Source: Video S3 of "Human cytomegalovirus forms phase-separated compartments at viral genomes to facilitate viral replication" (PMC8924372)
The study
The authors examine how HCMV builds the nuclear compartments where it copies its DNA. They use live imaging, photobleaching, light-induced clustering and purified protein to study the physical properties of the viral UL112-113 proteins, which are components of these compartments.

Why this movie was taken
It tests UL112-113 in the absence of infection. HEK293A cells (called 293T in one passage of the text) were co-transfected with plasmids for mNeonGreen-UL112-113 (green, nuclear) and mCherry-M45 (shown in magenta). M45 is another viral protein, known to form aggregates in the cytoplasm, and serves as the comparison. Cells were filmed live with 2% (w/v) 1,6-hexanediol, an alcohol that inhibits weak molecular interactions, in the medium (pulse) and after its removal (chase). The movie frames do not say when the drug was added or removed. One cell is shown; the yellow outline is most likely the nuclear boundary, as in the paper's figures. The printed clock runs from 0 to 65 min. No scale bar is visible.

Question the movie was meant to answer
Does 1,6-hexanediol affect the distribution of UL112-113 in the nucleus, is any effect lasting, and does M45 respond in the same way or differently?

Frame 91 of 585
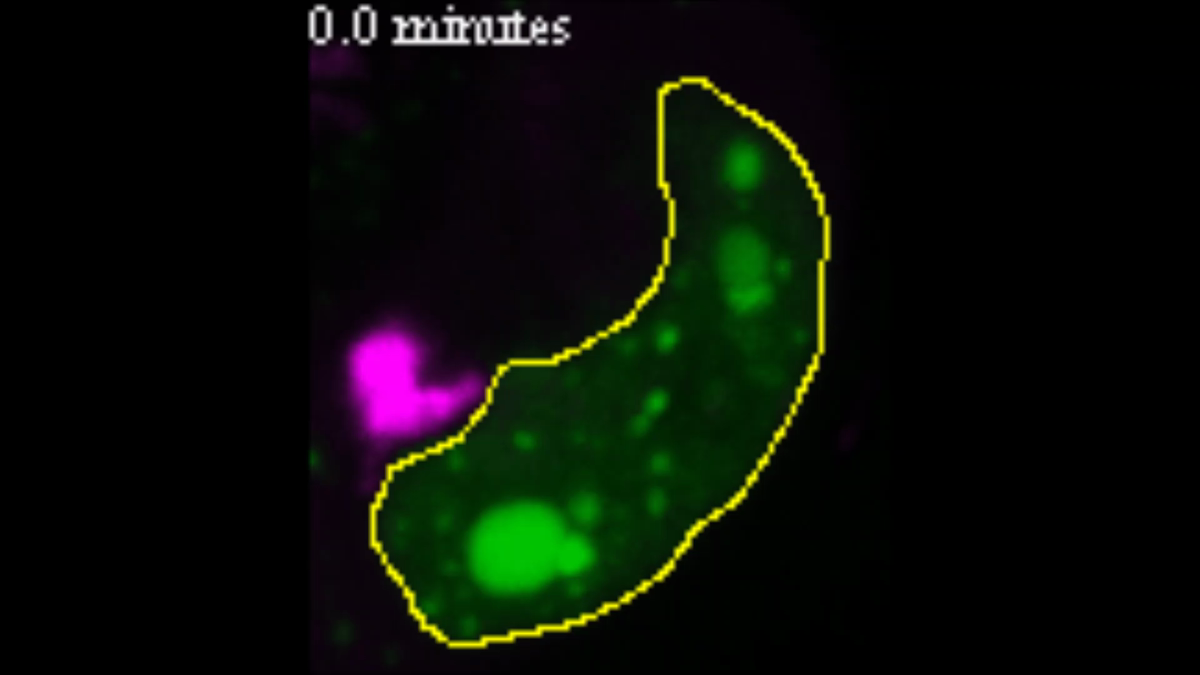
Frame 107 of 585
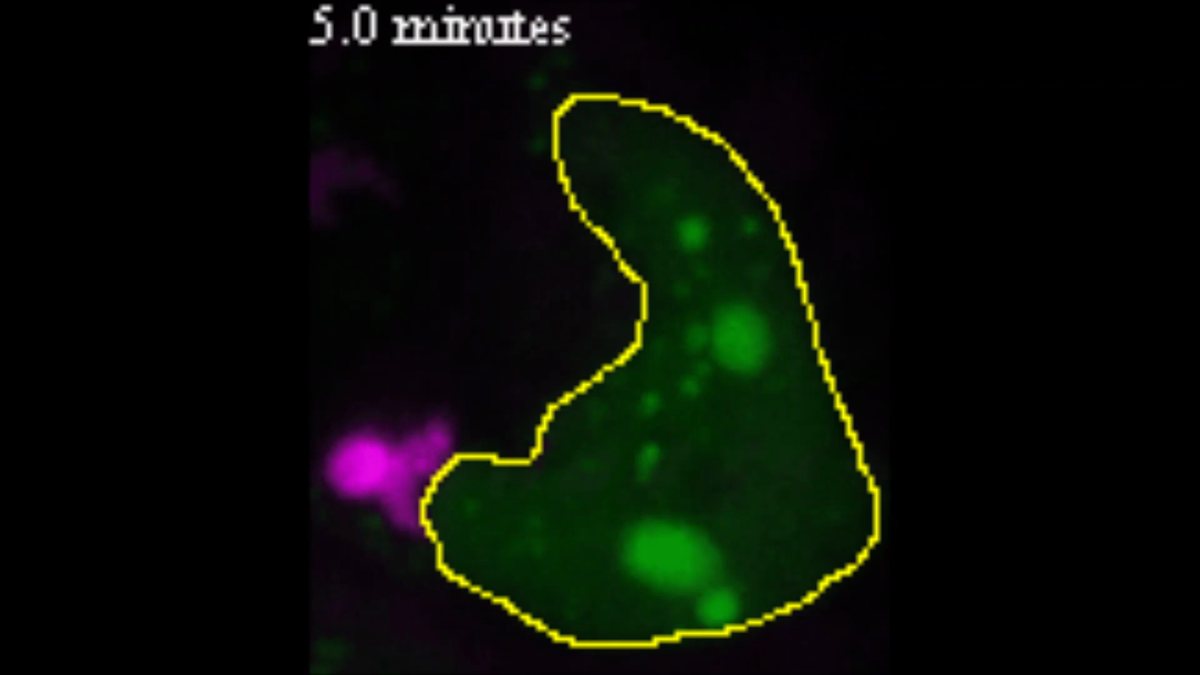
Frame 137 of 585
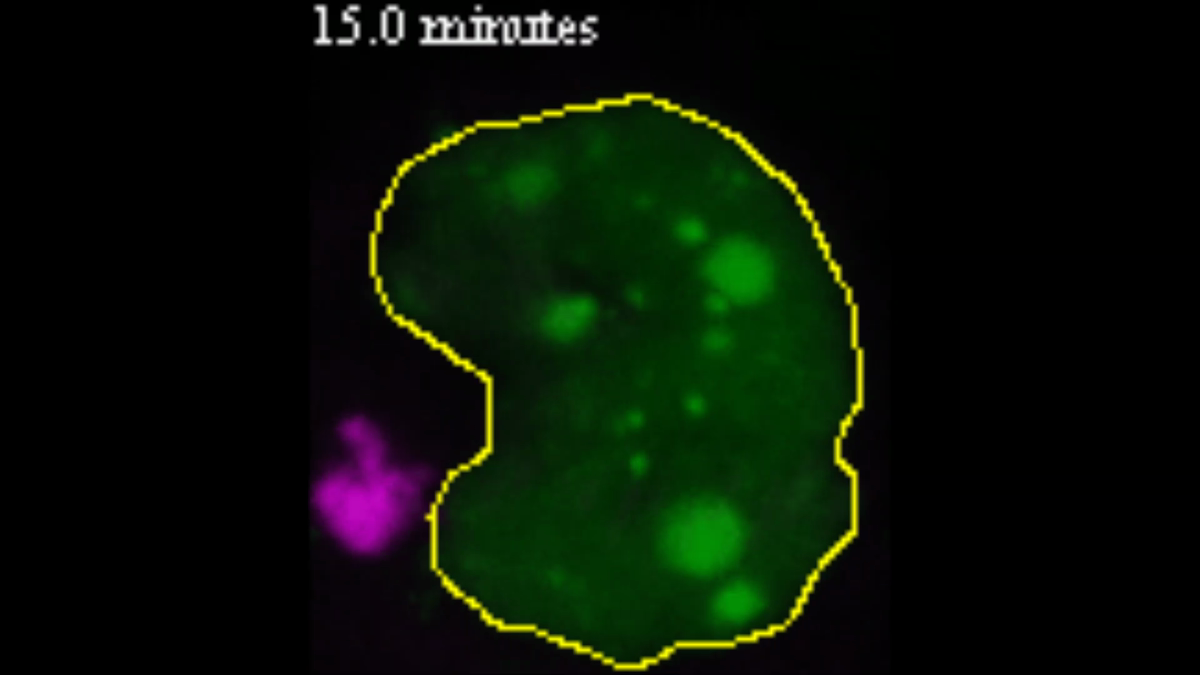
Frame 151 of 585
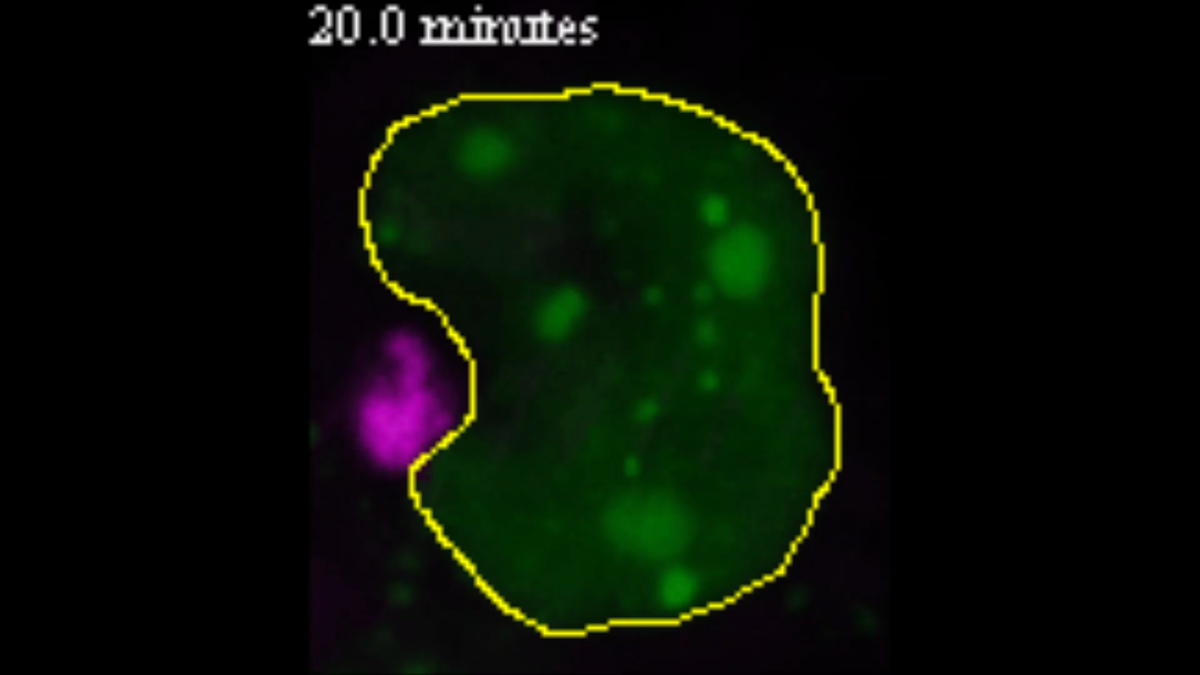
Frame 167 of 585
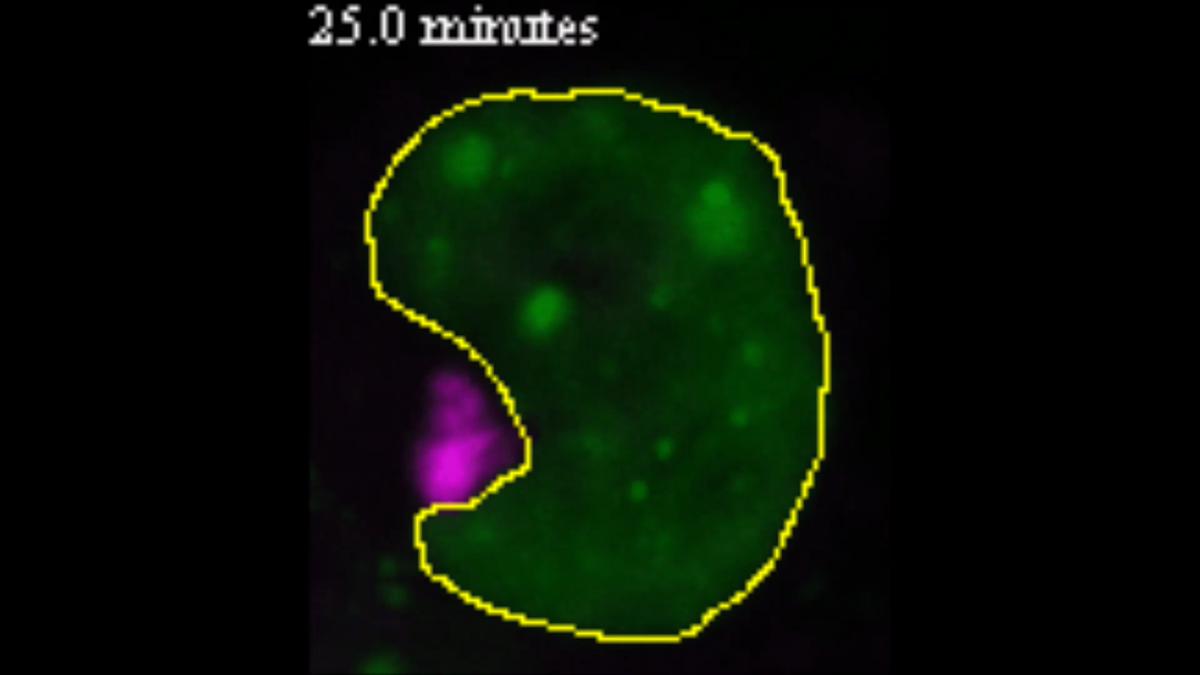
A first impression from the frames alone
M45 signal drops early in the pulse and rises early in the chase, so the comparison protein may not be fully inert. Frames: the aggregate is very bright at pulse 0 min, clearly dimmer by 5 min, stays dimmer to chase 0 min, then brightens by 5 to 10 min of the chase. The notes explain the two steps separately (movement, then medium or imaging change), but together they form a nearly symmetric response that brackets the drug exposure. Inference: hexanediol may reversibly loosen a less tightly packed fraction of M45, change mCherry brightness, or alter focus through the medium. If the step marks drug arrival and removal, the drug reached the cell within about 5 min, and the delayed UL112-113 loss would not be mainly slow delivery. The channel background also rises in the chase, which favours a partly optical cause for that step.

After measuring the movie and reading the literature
Control clump's brightness steps partly reflect imaging change
In the one cell shown, the comparison protein clump dims after drug treatment starts and brightens after washout, but the whole red channel brightens at washout and the cell moves and flattens during the dimming, so the movie does not show that the drug loosens the clump.

The deciding tests, a mock medium exchange, mCherry alone and a linear z-stack, cannot be run here, and all of this rests on 1 aggregate in 1 cell. M45 is the solid comparison for liquid UL112-113 droplets, so a reversible drug effect on it would matter.

Both brightness changes are there. In the pulse the aggregate's 99th percentile falls from 253, which is saturated, to 225 at 5 min and 190 at 10 min, then hovers at 178-212; the in-frame sum drifts to about a third by 45 min. The early fall coincides with the cell moving, the nuclear outline growing from 115k to 195k pixels by 15 min, and the aggregate changing shape and entering the nuclear notch. Dim magenta did not fall, so this change is local. Depth, orientation or focus is the simplest reading, but it is inferred.

The chase rise is different. Between 0 and 5 min magenta rises in 4 of 4 regions while nuclear green is steady. A fit excluding the aggregate gives slope 1.21 and offset 4.1; 4 of 4 neighbouring transitions give slopes of 0.90-0.98 and small offsets. This mapping predicts the aggregate's 99th percentile (237 against 233 observed) and mean (135 against 131). Against my reading, it predicts a sum of 80 where 94 is observed, from 65, so about half of that increase is unexplained, and the rise continues locally to 15 min. The aggregate also brightens by about 10% at pulse 55-60 min without any channel step. Part of the chase rise is therefore a red-channel change of unknown source; the rest is local and of unknown cause.

Loosening by drug predicts diffuse magenta falling on washout; it rises, though the channel step could mask a small fall. I leave about 13% for it.

The timing argument is not needed: the fraction of nuclear green in foci falls from 0.264 to 0.173 in 5 min and to about 0.01 by 60 min, so UL112-113 loss begins early in this cell.

The paper says M45 is 'barely affected' and prints this cell in Fig 2F without an intensity plot. Neither other movie has M45. Nearest in print beyond it, aggresome-type TDP-43 aggregates persist in hexanediol.

Verdict: observation partly confirmed; the single symmetric response is not supported; slight loosening is neither shown nor excluded. M45 brightness should not be quantified from this video.

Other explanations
A. Hexanediol reversibly loosens a fraction of M45 (about 15%). For: sum falls 120 to 57 between 5 and 45 min; nuclear magenta creeps 5 to 8 by 60 min; half of the chase 0-5 sum increase, and the 10-15 min rise, exceed the channel-wide mapping. Against: the nuclear creep comes mostly after the drop, while the aggregate sum is rising again; on washout diffuse magenta should fall as M45 re-packs but rises 8 to 12, though the red-channel step could hide a small fall.

B. Hexanediol reversibly lowers mCherry brightness (about 10% as main cause). For: red-only gain at washout. Against: diffuse magenta did not fall at pulse 0-5 min; background also rises at washout. Searches 19 and 23 found no direct test.

C. Photobleaching. May add to the slow pulse decline; cannot give the chase rise; p99 shows no steady fall from 10 to 60 min.

D. Focus or refractive change at exchange. Plausible for the pulse: green condensate p99.9 also drops 194 to 147 by 5 min, but those are drug targets. Disfavoured for the channel-wide chase step; open for its local remainder.

E. Display saturation and crop. Distort amplitudes; cannot alone make both changes.

Timing inference: UL112-113 focus fraction is 0.264, 0.173, 0.135, 0.119, 0.109, 0.052 at 0-25 min, about 0.010 at 60 min. Loss is already visible by 5 min in this cell, so M45 is not needed as a clock; the early point shares the cell-movement confound.

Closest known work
Nearest: PMC8924372 (opened), same cell and figure, concludes M45 is barely affected without quantifying brightness. What is left: only the numbers from its own video, which do not establish a biological effect.
PMC7585435 (opened): 4% 1,6-HD for 10 min does not change the number of aggresome-type TDP-43 co-aggregates (mutant PFN1, UBQLN2) but dissolves RBP-type ones. Same logic of an insoluble comparison; different protein, counts rather than brightness.
PMC8431809 (opened): review; M45 drives RIPK1 and NEMO into detergent-insoluble aggregates and its N-terminal fragment forms amyloid in vitro. No hexanediol passage was returned.
PMC8369800 (opened): long 1,6-HD exposure causes aberrant aggregation and smaller nuclear volume in mESCs. Here the outlined nuclear AREA grows instead; volume is not measured.
PMC7898662 (opened): 1,6-HD condenses chromatin; motion after 2.5% recovers after washing.
PMC7948595 (abstract only): 1,6-HD impairs kinases and phosphatases.
PMC7853141 (abstract only): M45 forms heteroamyloid with RIP3 in cells.
No test of M45 aggregate brightness in hexanediol appeared in the searches run.

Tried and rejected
Not runnable: mock exchange, mCherry alone, z-stack sum, beads. Spliced or duplicate frames: pulse 60 and chase 0 min look alike, but their high-pass correlation (G 0.178, B 0.346) is within the range of neighbouring pairs, so not duplicates. Chase 0 resembles pulse 60 in M45, background and green, so it probably precedes effective washout (inference). Second M45 object at top left as internal control: cropped and changing shape at 0-10 min, unusable. Faint regular streaks beside the aggregate occur in pulse and chase, so do not mark drug exposure. The channel-wide mapping as a full account of the chase rise: rejected, it misses half of the sum increase. Slope depends on fit: 1.21 by least squares, 1.32 by SD ratio; aggregate pixels alone give slope 1.14, offset 19.5. Sibling movie mmc3: corner background 10 to 0 between pulse 90 and chase 0 min at 24 hpi, so baselines change in this series; but that step is at the splice and downward, unlike here. mmc2 only scanned for image changes.

